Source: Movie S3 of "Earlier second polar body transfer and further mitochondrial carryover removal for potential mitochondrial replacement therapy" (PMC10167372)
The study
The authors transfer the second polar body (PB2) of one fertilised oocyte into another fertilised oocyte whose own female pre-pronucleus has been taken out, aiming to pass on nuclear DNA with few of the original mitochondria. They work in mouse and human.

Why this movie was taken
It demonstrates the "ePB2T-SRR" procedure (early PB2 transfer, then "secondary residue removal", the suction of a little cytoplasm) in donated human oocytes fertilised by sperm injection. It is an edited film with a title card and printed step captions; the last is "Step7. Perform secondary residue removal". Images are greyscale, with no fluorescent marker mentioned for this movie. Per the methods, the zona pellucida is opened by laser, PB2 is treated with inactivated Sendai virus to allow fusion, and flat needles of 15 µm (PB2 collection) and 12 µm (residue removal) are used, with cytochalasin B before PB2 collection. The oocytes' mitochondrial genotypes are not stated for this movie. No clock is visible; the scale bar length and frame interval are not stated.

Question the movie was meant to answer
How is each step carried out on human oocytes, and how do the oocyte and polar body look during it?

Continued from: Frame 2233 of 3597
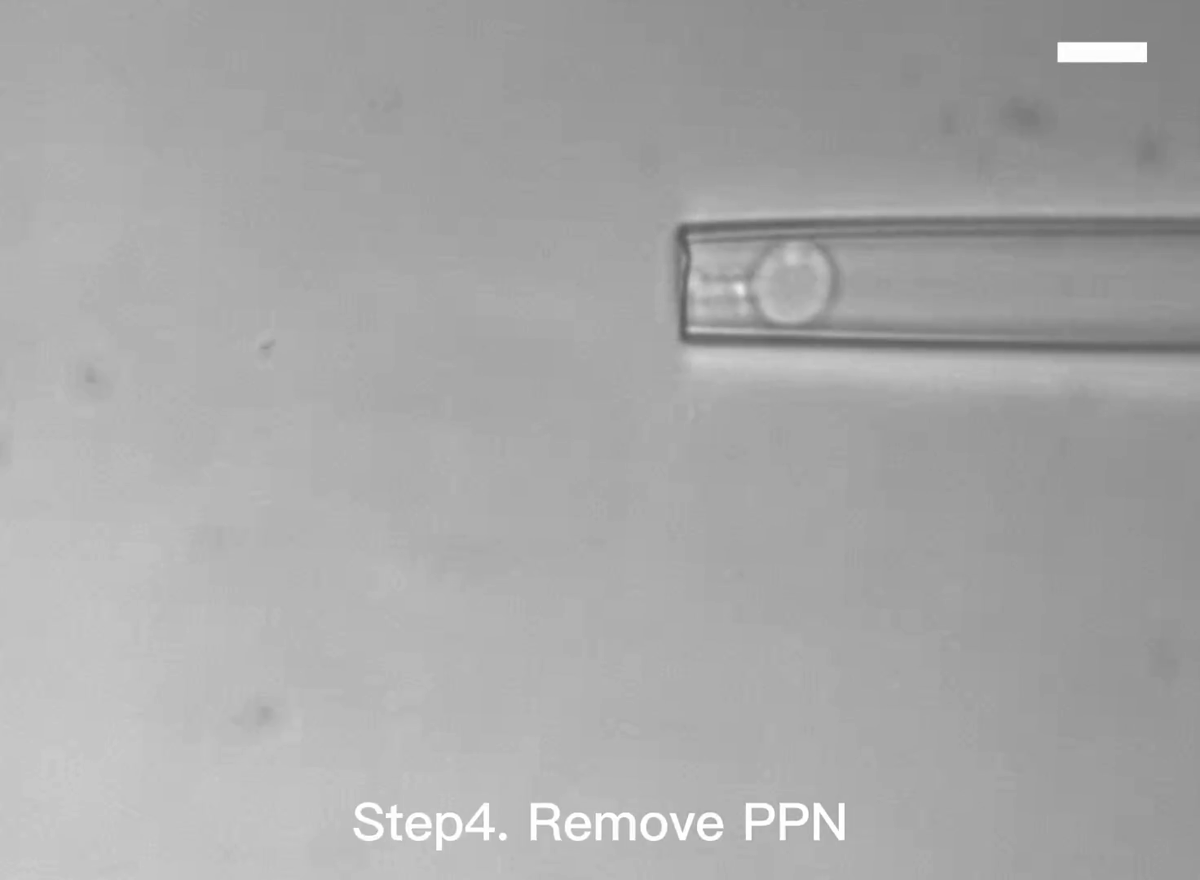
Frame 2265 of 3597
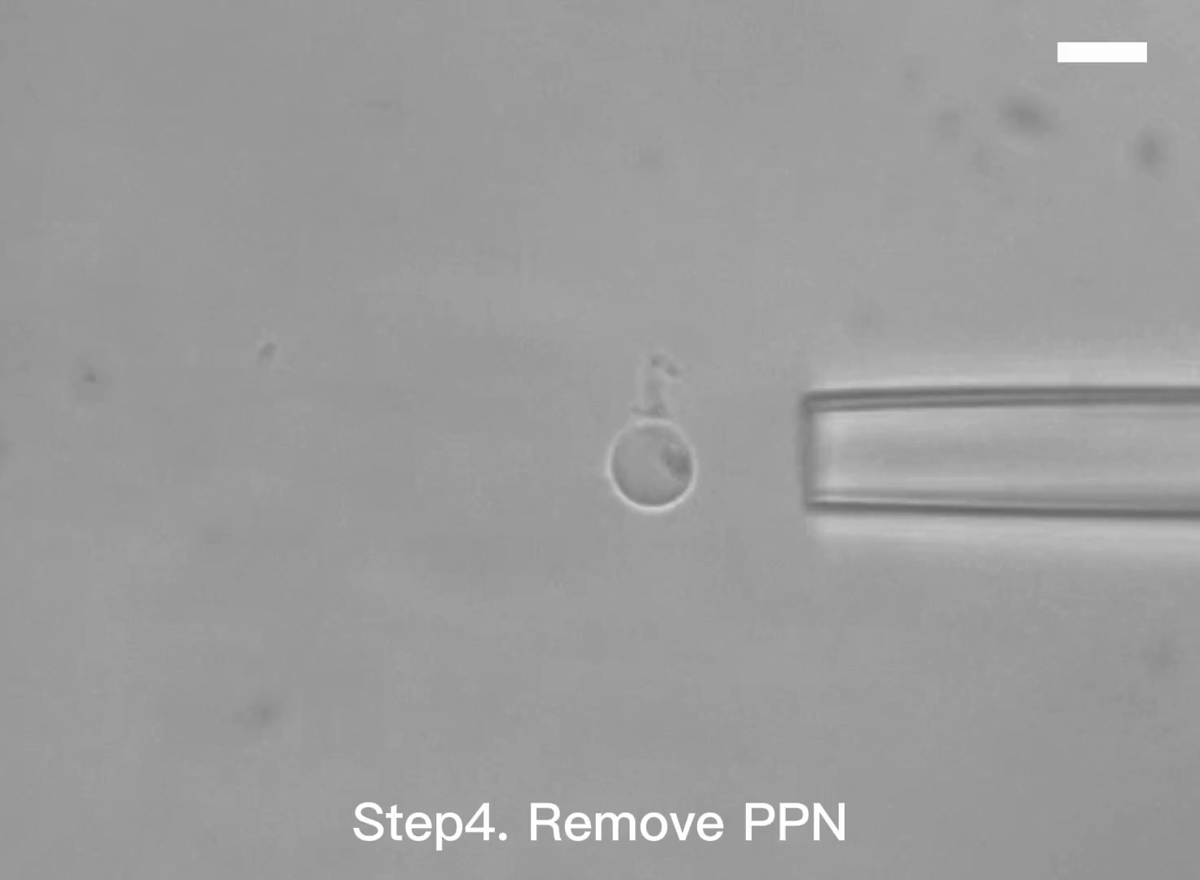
The isolated PB2 has left the needle intact and now lies free in the medium, still carrying its stalk. It emerges stalk first and soon comes to rest, keeping its round outline and nearly the same diameter. It shows no swelling, shrinkage or blebs, which further supports a resealed membrane.

The stalk keeps its length, basal bead and knobbed, slightly bent end even without the bore around it. That rules out confinement by the glass and slightly favours a stiff core, such as residual midbody microtubules, though a resealed membrane tube in still, viscous medium could also persist.

The inclusion near PB2's edge stays about a quarter turn from the stalk as the whole cell rotates, so it is a fixed internal structure; its switch from bright to dark is focus. Chromatin still attached to the spindle would be expected nearer the stalk's axis, making an organelle cluster or vacuole somewhat likelier. The emptied needle waits beside PB2, and fusion has not begun.

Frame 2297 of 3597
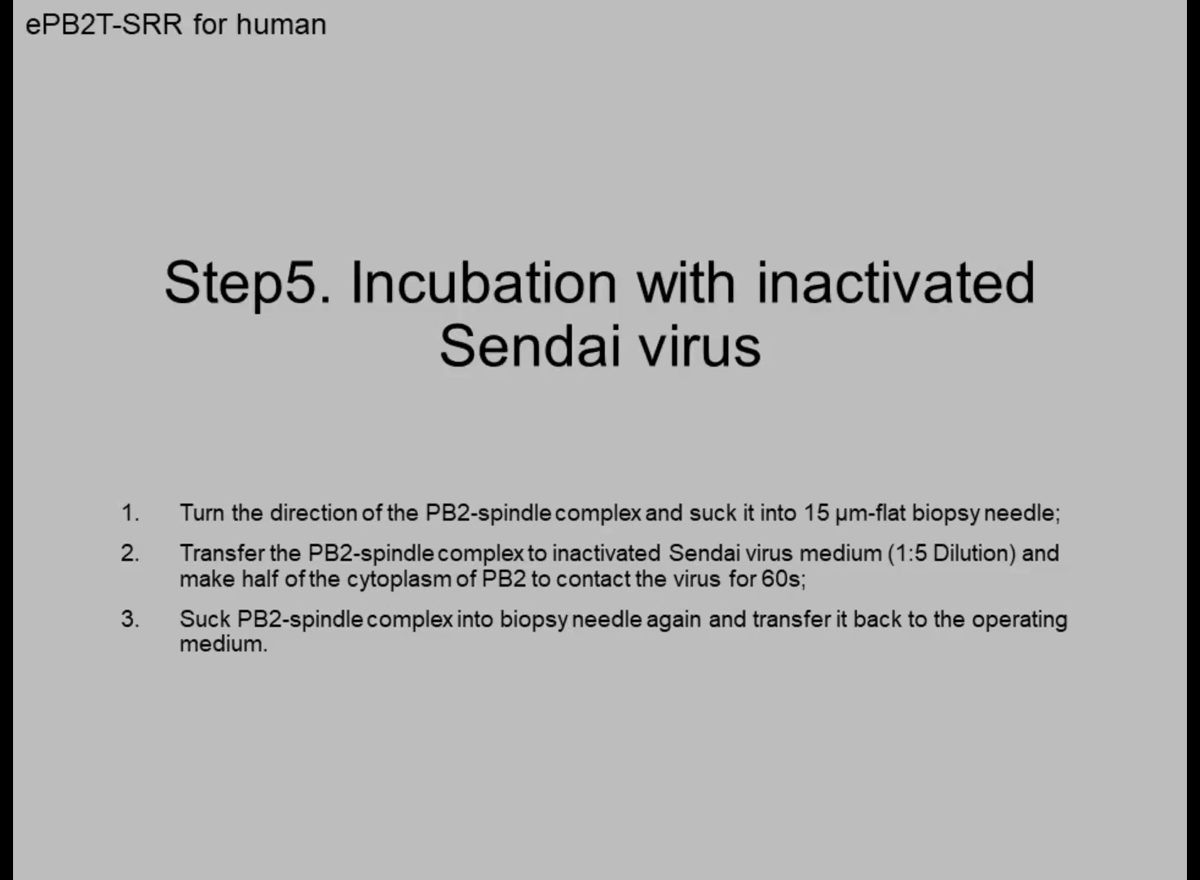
The isolated PB2 does not visibly change as the needle backs away: it stays round and sharply bounded, with its stalk and edge inclusion in place, until the film cuts. It holds its shape untouched, which fits a resealed membrane but does not test viability.

The new card says PB2 will next be primed for fusion, with half of its cytoplasm exposed to diluted inactivated Sendai virus for 60 s. In other work, the viral HN protein binds sialic acid on cell surfaces and the F protein then merges membranes at neutral pH; inactivation blocks replication but leaves these envelope proteins working. Partial exposure probably gives PB2 one fusogenic face while limiting the virus carried into the recipient.

PB2 must also be turned before aspiration, probably to bring its rounded side to the needle mouth and shelter the stalk deeper inside. The card again calls this a "PB2-spindle complex", but microtubules remain undemonstrated, and no virus contact is shown yet.

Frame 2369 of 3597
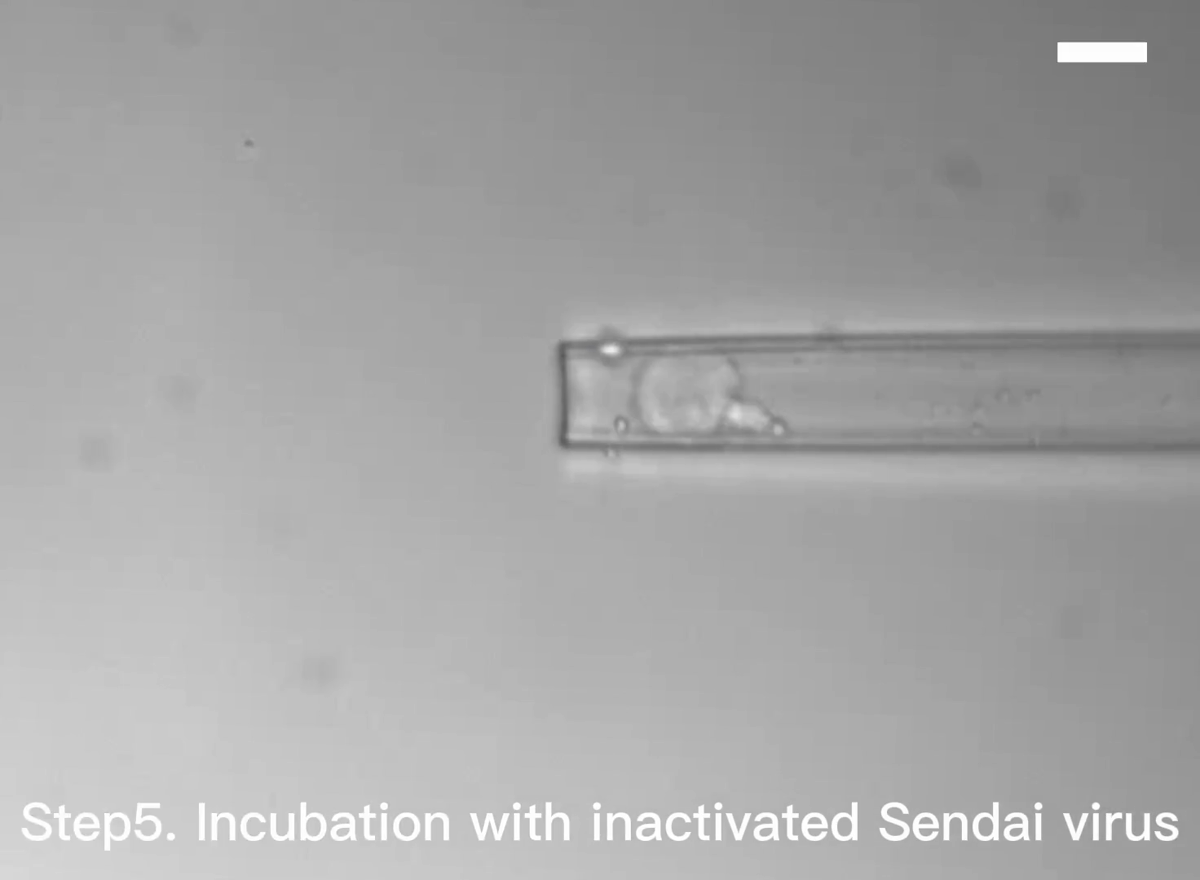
The isolated PB2 is drawn back into the needle stalk first, so its rounded side now faces the mouth. This is the reverse of how it emerged, and it supports my guess that turning shelters the stalk and leaves the smooth membrane available for virus contact; the turn itself was cut.

PB2 goes from lying just outside, with its stalk reaching into the mouth, to sitting wholly in the bore without tearing or leaking. Its stalk holds, but now slants toward the wall and looks thicker, as a flexible membrane tube or bendable residual spindle might under suction. The bright bead at its tip was already on the glass there before PB2 entered, so it should not be counted as the stalk's own knob. PB2's broader, hazier outline is largely defocus, though slight squeezing is possible.

This is probably loading before transfer: half-exposure to virus is not visible, and the medium cannot be identified by eye.

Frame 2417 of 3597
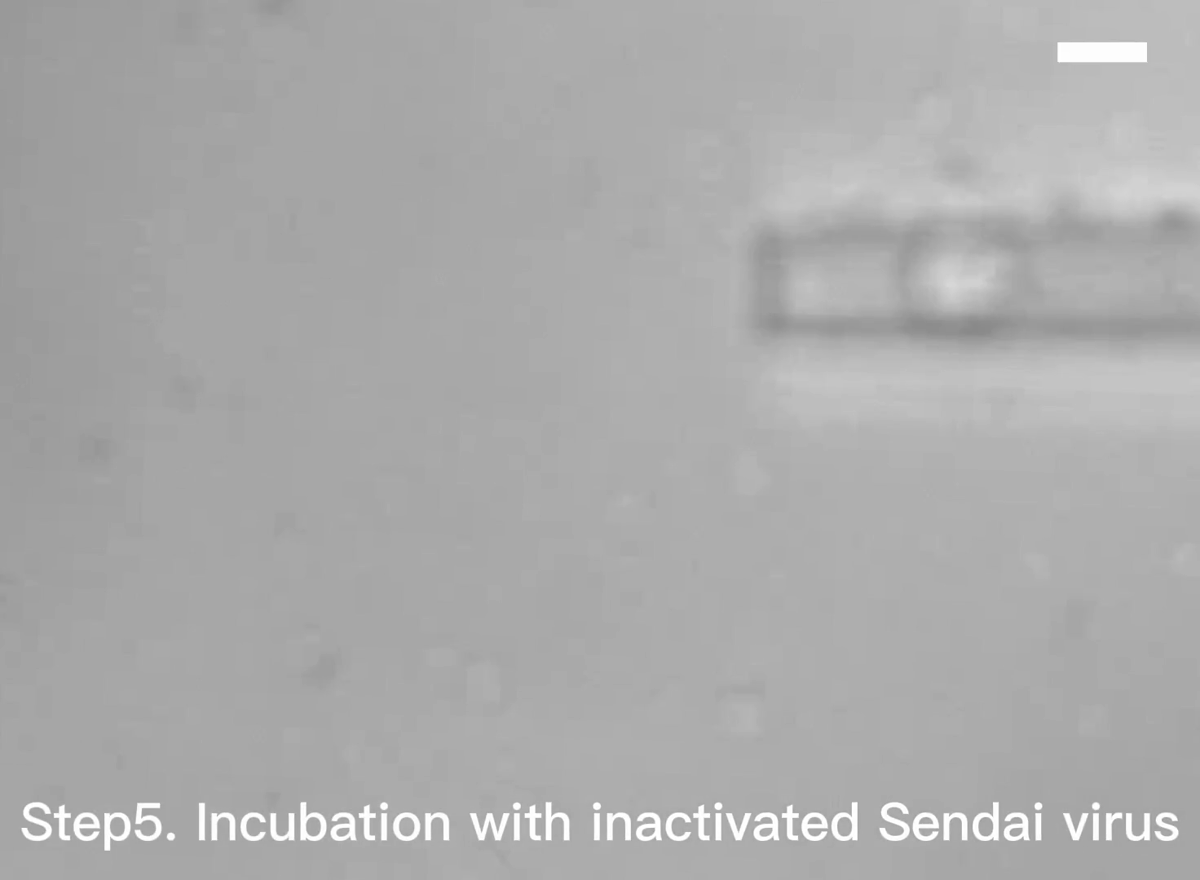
The isolated PB2 is being carried between media, probably from its holding drop through the overlying oil into the diluted Sendai virus drop. Before the needle lifts, PB2 is drawn slightly deeper, leaving a plug of medium ahead of it. PB2 then holds that position while a curved liquid boundary wraps the needle, as expected where an aqueous drop meets oil. This plug would keep the oil's surface tension, which could rupture so small a cell, off the PB2 membrane.

PB2 remains rounded, and its stalk is still visible on the side away from the mouth during the crossing, so the transfer has not obviously torn or lysed it. Its bright centre is defocus.

New specks surround the needle afterward, which fits a different drop, but single virions are too small to resolve here, so these would be aggregates or debris. PB2 is still wholly inside the bore: its half-exposure has not begun, and virus binding cannot be seen.

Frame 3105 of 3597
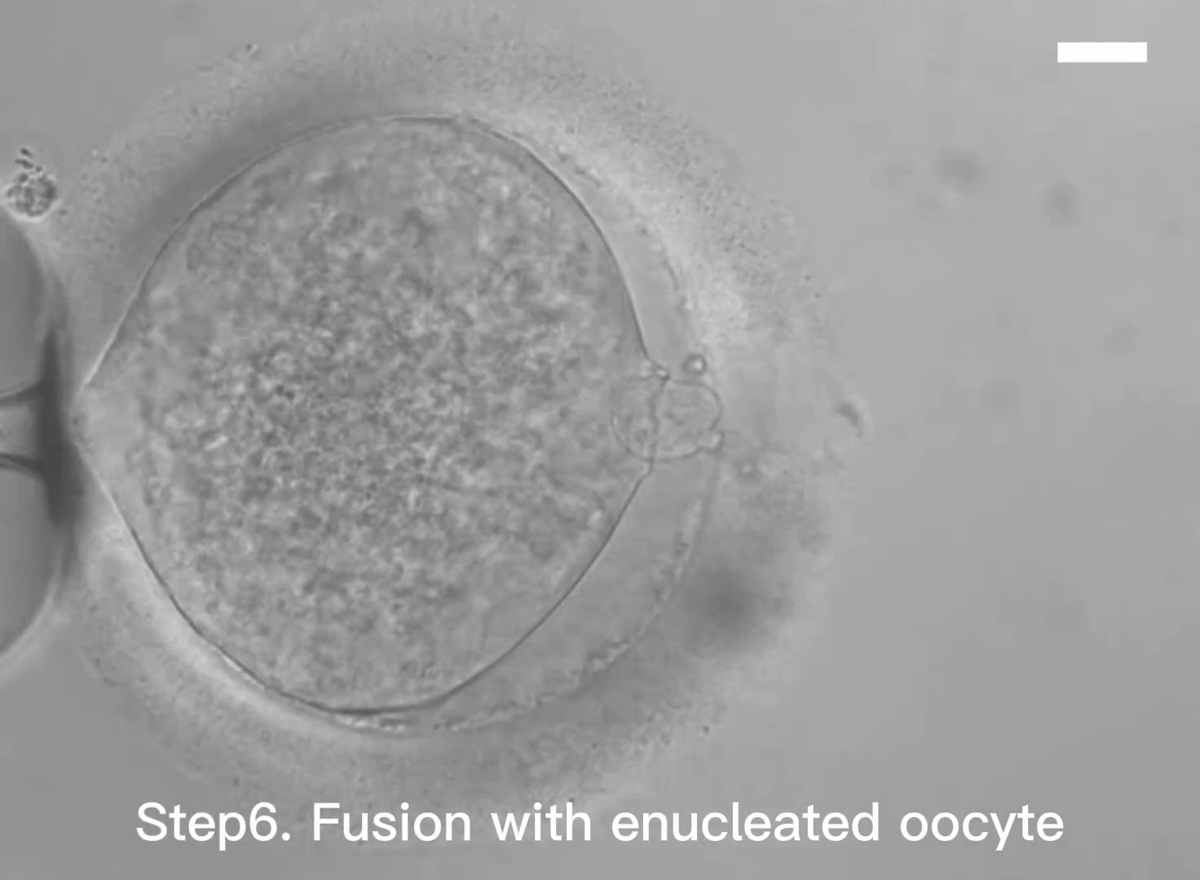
The isolated PB2 is primed with virus and pressed onto a different oocyte, the recipient. In a medium full of specks, PB2 is moved to the needle mouth and held with about half its rounded face bulging out and its stalk sheltered inside, as the caption asks for 60 s, then drawn back in. Virus binding itself cannot be resolved. The next card calls the recipient "half-enucleated", presumably because only the female set was taken; I see no pronucleus.

The needle carries PB2 through the zona and presses the oolemma into a deep pit without breaking it. PB2 is held against the pit's floor, for 2 minutes by the caption, which brings the two membranes close enough for HN to bind and F to act. As the needle withdraws, the recipient's surface is pulled out with it into a blunt peak that stays attached to PB2 once the needle has gone. This shows real adhesion, as expected if PB2 grips the oolemma, although needle suction may have helped the pull.

PB2's outline straddles the oolemma, and an irregular line still crosses it where the membranes meet, so full merging is not shown. PB2 stays clear and distinct from the granular ooplasm. A bright, short rod on its outer side, reaching into the zona, is probably its stalk.

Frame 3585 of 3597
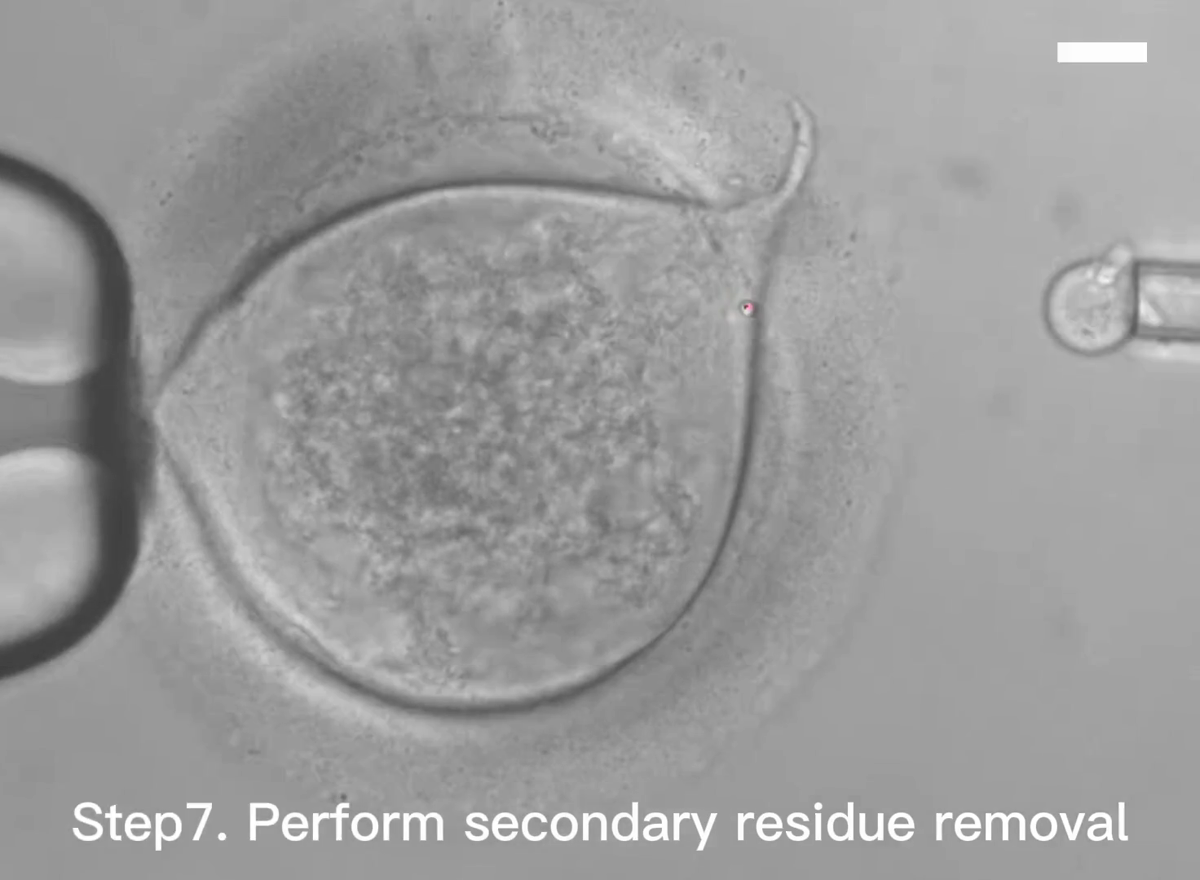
The recipient oocyte absorbs PB2 and later gives up a small packet of cytoplasm. A short series of near-still views shows the fusion. PB2 first sits on the oolemma as a round bud; it shrinks by about a sixth in diameter, or nearly half its volume, then sinks to a cone and finally a nub with a stalk reaching into the zona. Meanwhile a cluster of coarse granules comes into view in the ooplasm just beneath, probably PB2's contents. This is what viral fusion should do: once a pore opens and widens, PB2's membrane joins the oolemma and its cytoplasm flows in. The caption gives 15–20 minutes.

The card sets residue removal about 2 hours later, once a female pronucleus begins to appear: about one PB2 volume of ooplasm is taken with the spindle, avoiding the pronucleus. In the authors' labelled mouse zygotes, PB2's mitochondria stay mostly near the entry site for 80 minutes, which would make this local suction worthwhile.

The needle dents the oolemma near a strand crossing to the zona, draws a rounded packet into its lumen and backs out, stretching the oocyte into a peak and a tail that later hooks. No ooplasm leaks. The released residue is close to PB2 in width. No pronucleus is visible. The central granules may partly reflect drug treatment, since cytochalasin B can cluster mitochondria in mouse oocytes [PMC9648687]. PB2 chromatin's retention and mitochondrial removal remain untested.

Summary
Human oocytes complete meiosis II after sperm injection, leaving one maternal chromatid set in the ooplasm (the female pre-pronucleus, PPN) and its sister set in PB2, with little cytoplasm. The procedure uses the persisting connection between them. The oolemma was pushed into a funnel before it gave way, and a small dark body, probably the sperm, was left inside (361–601). A laser then cut a channel through the zona (about 1000–1140), and PB1 was drawn out without visible injury to the oocyte (1285–1321). A probable PB2 was present by 1441. It was aspirated with a following packet of cortex (1489–1513), and two linked, rounded bodies were released (1609–1785), leaving a puckered oocyte that did not leak. Swinging the needle stretched the neck to a thread, and the packet was left behind by 2083. PB2, round and stalked (2209–2281), had about half its surface held out in the virus medium (2461–2599), was pressed into a pit in the recipient's oolemma (2803–2989) and adhered to it (3001–3105). It then shrank from a round bud to a nub as it fused (3109–3277). A PB2-sized packet of ooplasm was finally withdrawn (3457–3595), leaving a tailed, apparently resealed oocyte. Frame numbers give order, not biological time, because the film is edited; the captions supply the times. Steps may not all show the same cells.

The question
The movie answers this well for handling. Each step is shown: injection, zona drilling and PB1 removal, complex aspiration and release, shearing off the PPN packet, virus exposure, docking, fusion and residue removal. Oocytes deform deeply, spring back and apparently reseal, while PB2 stays smooth, clear and unlysed until it merges. Not seen are PB2 extrusion, PPN removal from the recipient and the exact moments of separation; fusion is shown as a few near-still views. Without labels, PPN removal, retention of PB2 chromatin and mitochondrial depletion remain inferred. No pronucleus is visible, and later development is not shown.

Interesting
1. The isolated body (2257) measures about a seventh wider than the smaller member of the pair (1747), or roughly 1.5 times its volume. However, the needle is also about a fifth wider after the cut (2113 against 2209). A change of needle, cell or magnification therefore explains this at least as well as swelling or kept PPN-side cytoplasm. Confidence that it is biological is low. Unedited films with a calibrated scale and DNA dye would settle it.

2. PB2 joins the recipient in stages. It is full size at 3109–3163, about a sixth narrower at 3169–3193, then a cone and a nub, while coarse granules come into view under the fusion site. Confidence in the shrinkage is high; that the granules are PB2 contents is a guess. In the authors' labelled mouse zygotes (Movie S1), PB2 mitochondria stay mostly near the entry site for 80 minutes. Mitochondrial dye in PB2 would show whether this holds in human oocytes.

3. The withdrawn residue (3571–3595) is close to PB2 in width, matching the card's target of about one PB2 volume, and it is taken near a strand crossing to the zona. Removal may recover much of PB2's cytoplasm but could risk its chromatin. Confidence in the size is moderate, in the risk low. DNA staining and mitochondrial genotyping of residue and oocyte would test it.

